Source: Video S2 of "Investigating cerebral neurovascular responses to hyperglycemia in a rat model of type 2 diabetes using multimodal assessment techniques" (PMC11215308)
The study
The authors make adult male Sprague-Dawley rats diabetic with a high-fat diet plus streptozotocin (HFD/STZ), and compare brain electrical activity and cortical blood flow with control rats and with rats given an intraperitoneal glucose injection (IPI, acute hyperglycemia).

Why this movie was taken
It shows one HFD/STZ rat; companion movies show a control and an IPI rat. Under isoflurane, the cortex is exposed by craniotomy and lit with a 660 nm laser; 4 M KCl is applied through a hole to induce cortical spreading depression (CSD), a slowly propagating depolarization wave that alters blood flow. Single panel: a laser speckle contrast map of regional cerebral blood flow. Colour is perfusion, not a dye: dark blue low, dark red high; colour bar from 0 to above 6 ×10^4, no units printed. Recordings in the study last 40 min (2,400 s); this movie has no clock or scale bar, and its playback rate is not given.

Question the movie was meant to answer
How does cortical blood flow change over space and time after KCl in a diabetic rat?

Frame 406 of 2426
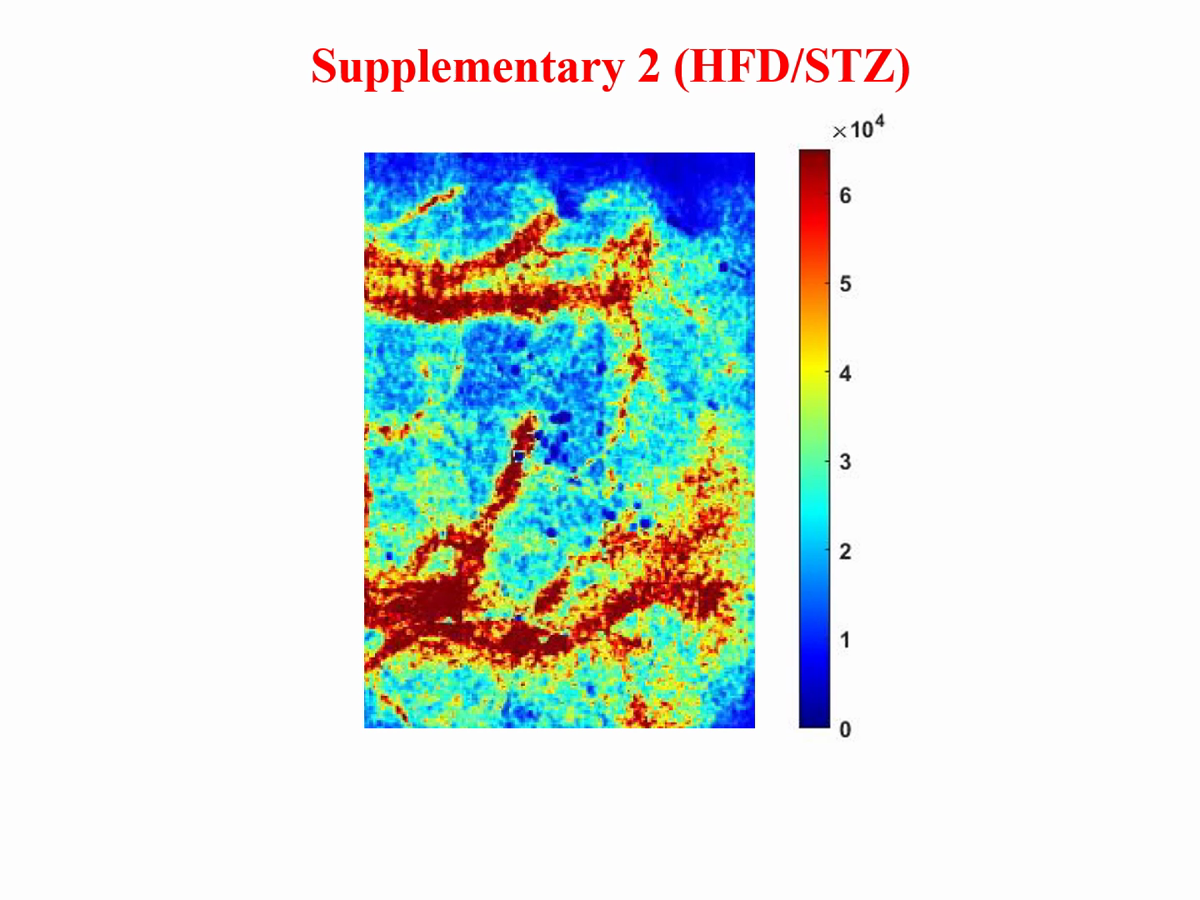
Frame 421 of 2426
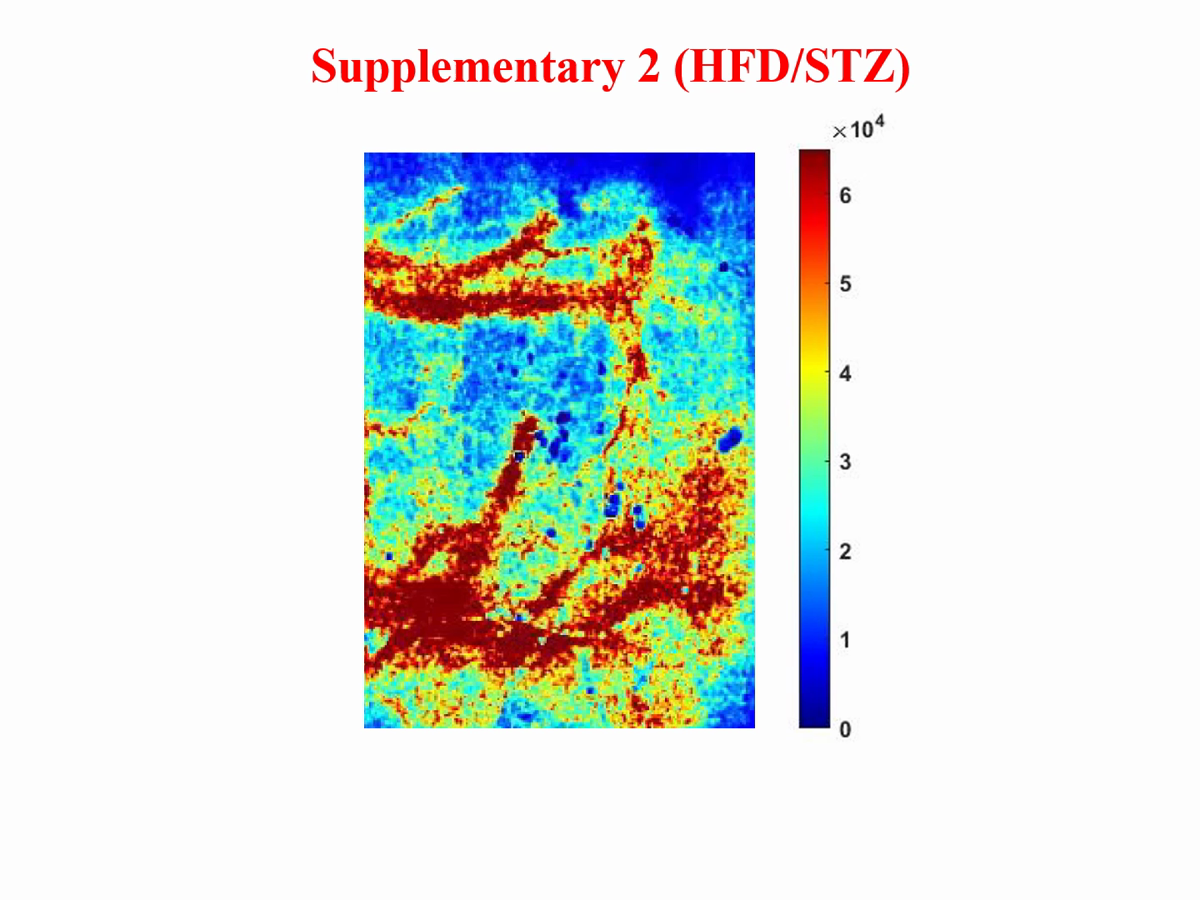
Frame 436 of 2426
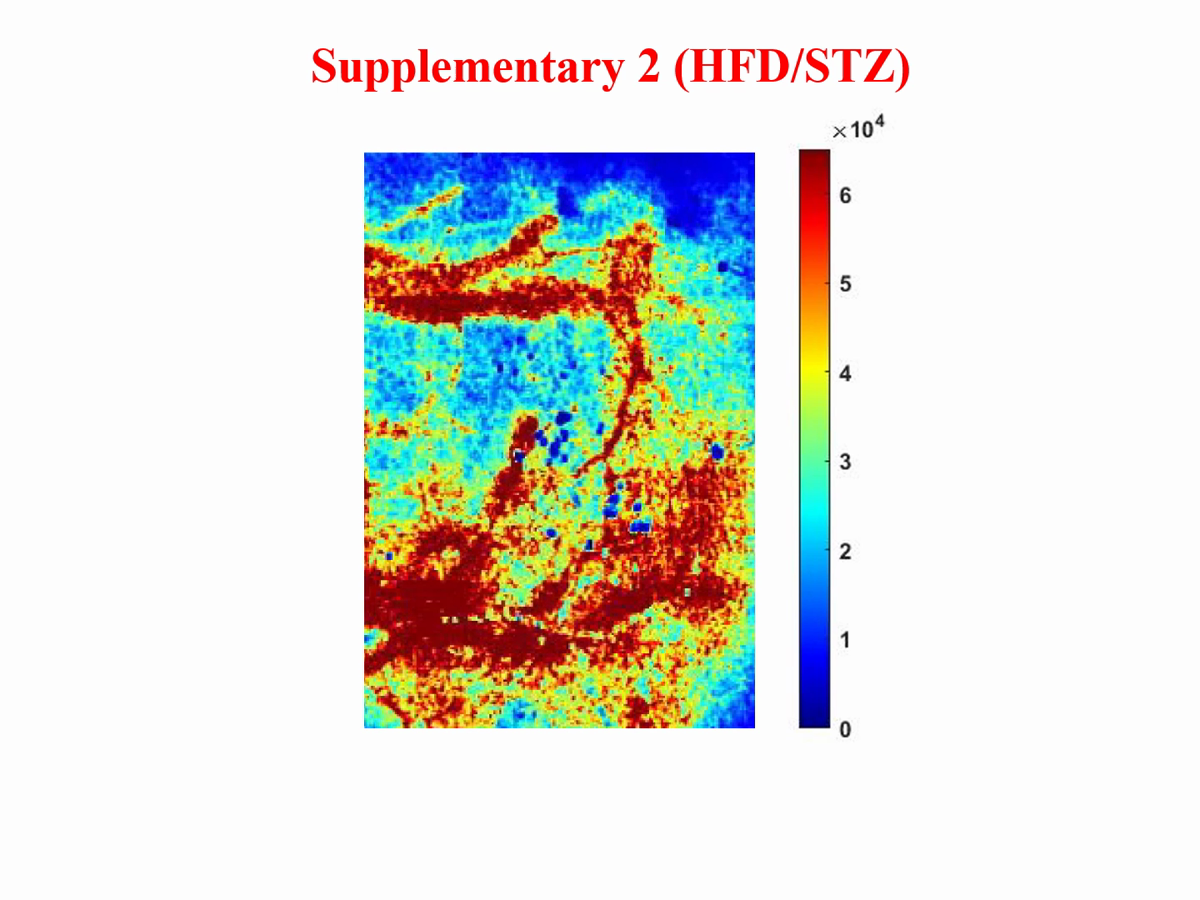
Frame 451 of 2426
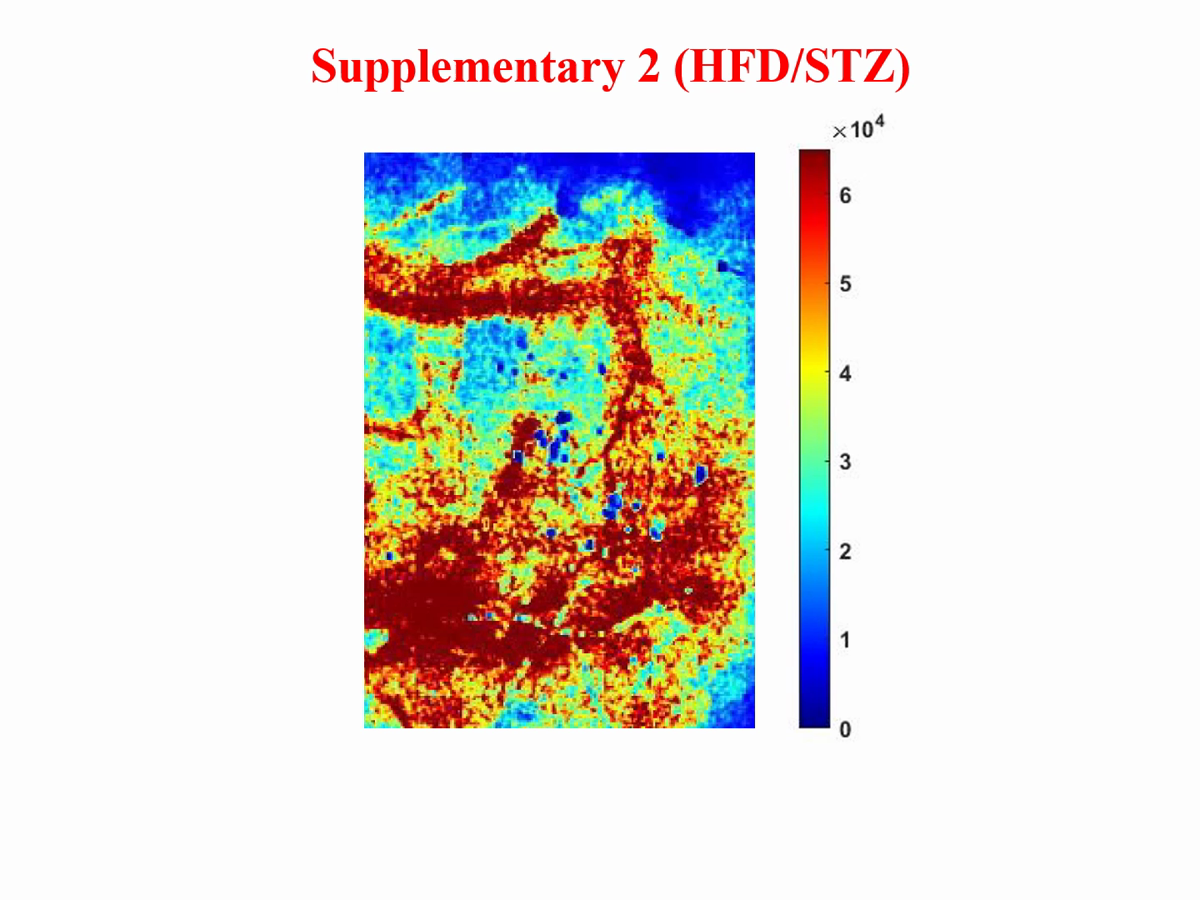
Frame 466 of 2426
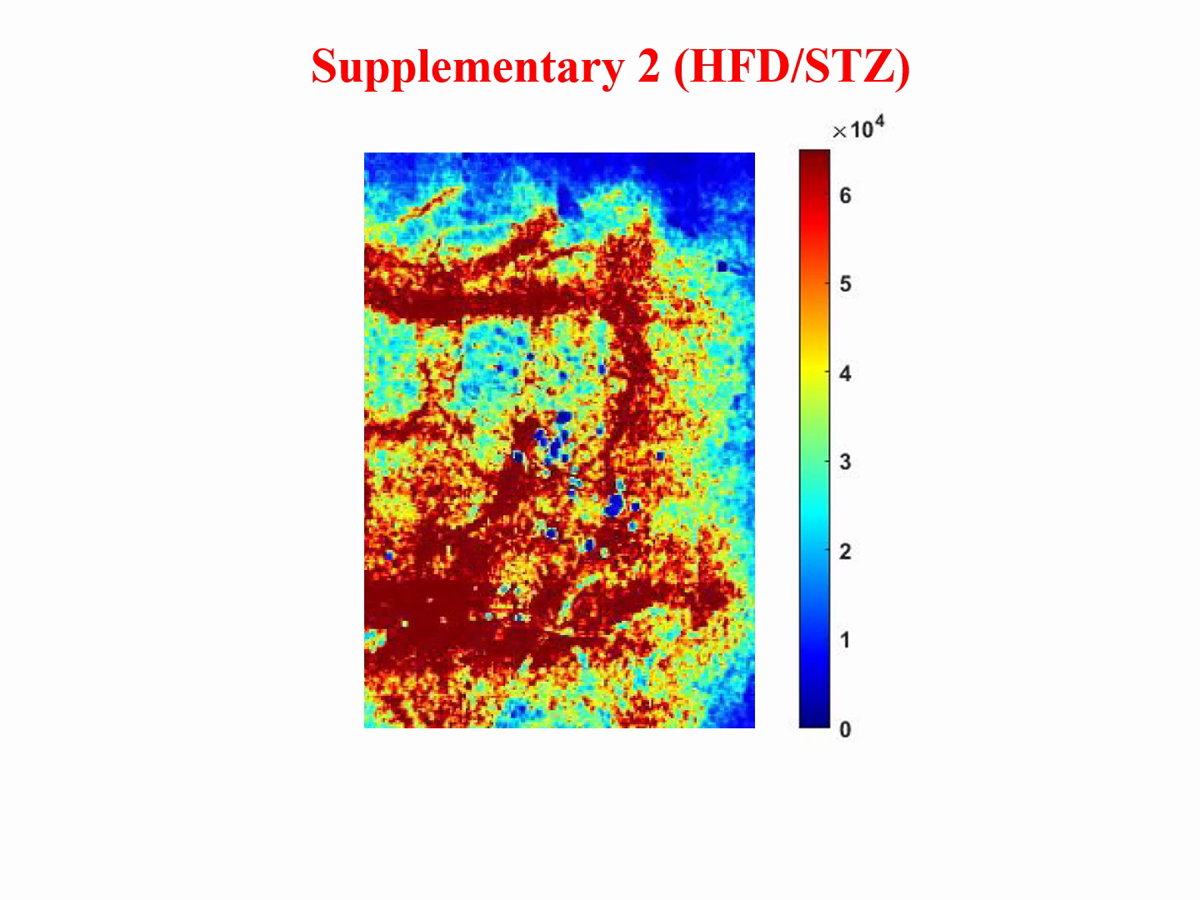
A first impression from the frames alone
A surface arteriole loses flow along its whole visible length within about five frames while nearby tissue is already hyperemic, then reopens above its resting level. Seen: the vessel is present at 401 and nearly gone at 406. The stem disappears although tissue around it has not yet responded, and lower lateral tissue has been rising since 376–391. The vessel stays faint about 55 frames, and the stem refills as hyperemia reaches the tissue beside it. Known: spreading depolarization can both constrict and dilate cortical arterioles. Inference: one arteriole constricts while its neighbours dilate. The near-simultaneous loss points to closure of an upstream feeder or fast conducted constriction, not a front crossing the vessel. An alternative is flow stagnation, with opposing pressures cancelling between two supplies if the arc is an anastomosis. That would remove red-cell motion without constriction.

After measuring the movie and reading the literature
A brain-surface vessel repeatedly loses its flow signal
One surface vessel in one diabetic rat's brain lost most of its flow signal and regained it three times in about 40 minutes; the first loss began about 300 seconds before the spreading wave appeared in view, so a visible wave was not needed for that loss.

What could not be tested comes first. The movie holds neither vessel diameter nor direction of flow, so closure and stagnation cannot be separated; the one proxy, signal width, showed no narrowing before the loss. Figure 2, which the Methods cite for the KCl procedure, was not opened, so whether KCl was present at frame 1 is unsettled. Nothing here establishes a spontaneous event.

The first reader's sighting is real. A winding surface vessel crossing the central trunk loses most of its flow signal around frame 406 while tissue beside its stem hardly changes, and regains it by 461 as hyperaemia arrives. Registration is stable, and both other vessels measured keep their contrast. Mid-stem dimming begins at 391-401, and dark blobs hide the arc's lateral end. 'Above resting level' holds for the absolute index but not for contrast over the brightened surroundings.

The decisive finding lies outside the reader's window. The same stem dims three times: 1.94 to 0.29 near frames 76-111, 2.17 to 0.31 at 406-451, and about 1.5 to 0.50 at 791-801. In two of three events no wave is in view; the first begins about 300 frames before hyperaemia appears. The passing wave is therefore not the whole cause, though it may have timed the second event.

The events are not alike. Only the second is sharp at both edges; the first recovers slowly and the third ramps both ways. In the first, the feeder (core 5.25 to 4.23) and flanking tissue dim too, which speaks for some upstream or wider low flow. In the second, feeder and side branch dim slightly but stay visible.

I favour reversible closure in one unbranched segment (0.5). One closed point would darken the whole conduit, so fast conducted constriction is not required. Stagnation (0.25) is the main rival: it fits the unchanged width, but the joining vessel rises steadily in event 2 while the stem stays near zero, and does not change in event 1.

No clean match occurs in the other two movies. A control vessel fades about four times, but its surroundings dim too; the IPI scan was incomplete. Diabetes is neither implicated nor excluded.

The source text read does not mention the losses, and Figure 5D's time points miss all three. The nearest opened paper, PMC6856663, reports graded constriction around spreading depolarization. What remains new is repeated loss in one vessel of one rat. Two-photon diameter and red-cell velocity before any KCl would decide it.

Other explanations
1. Flow stagnation between two supplies, 0.25. For: a descending vessel meets the arc, and a faint limb persists there in event 1; width does not narrow. Against: in event 2 the descending core climbs 4.8->6.4 from 406 to 436 (near display saturation) while the stem stays near zero, where a null should be passed through; in event 1 the descending vessel does not change. Not excluded: off-screen network unknown.
2. Wave-triggered constriction as the whole cause, 0.08. For: event 2 begins as hyperaemia reaches the arc's lateral end. Against: 2 of 3 events have no wave in view. The wave may still have timed event 2.
3. Upstream feeder narrowing or a local low-flow dip, 0.1. For: feeder and flank dimming in event 1; dimming at the side branch in event 2. Against: feeder and side branch never vanish; 2 of 2 other vessels keep contrast.
4. Transient plug, 0.05. Three reversible losses on one stem argue against; not excluded.
5. Imaging artefact, 0.02. Stable registration; loss follows one vessel's outline. Dark blobs affect only the arc's lateral end.

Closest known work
NEAREST OPENED: PMC6856663 (passages). Same: spreading depolarization in anesthetized rats, speckle imaging plus pial arteriole diameter; an early vasoconstrictive component more apparent in older animals. Differs: arterioles dilate to ~124% then narrow to ~93-95%; no repeated near-complete loss of one vessel, or loss without a wave, in the passages read. What is left as new is only that repeated, single-vessel loss, in one rat.
PMC7067739 (passages). Same: rat pial collaterals by speckle and two-photon. Differs: follows MCA occlusion; reversal and narrowing over 90-270 min.
PMC8395146 (passages). Same: segmental pial microvasospasm. Differs: mouse subarachnoid haemorrhage, examined at 3 h.
Abstracts only, not opened: PMC5622169 and PMC12361817 (arteriolar flow oscillations, 0.005-0.5 and 0.05-0.25 Hz); PMC6169741 (KCl pulses and conducted constriction in isolated mesenteric arteries).

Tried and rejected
Signal width to separate constriction from stagnation: no narrowing found. Whole-field ridge-loss fraction: swamped by hyperaemic saturation after the wave, but its early peak revealed event 1. Segment scan: recovers the reader's event and events 1 and 3 on the same stem, so it detects a case visible by eye; it also gives many short hits on faint ridges, including 2 elsewhere in the main movie, treated as noise. IPI vessel loss rejected: a dark patch covers it. Low stem contrast at 476-546 is background saturation. Periodicity: dropped, only two intervals. 'All-or-none in every event': dropped, sharp at both edges in 1 of 3. One script returned nothing and was replaced by a check.

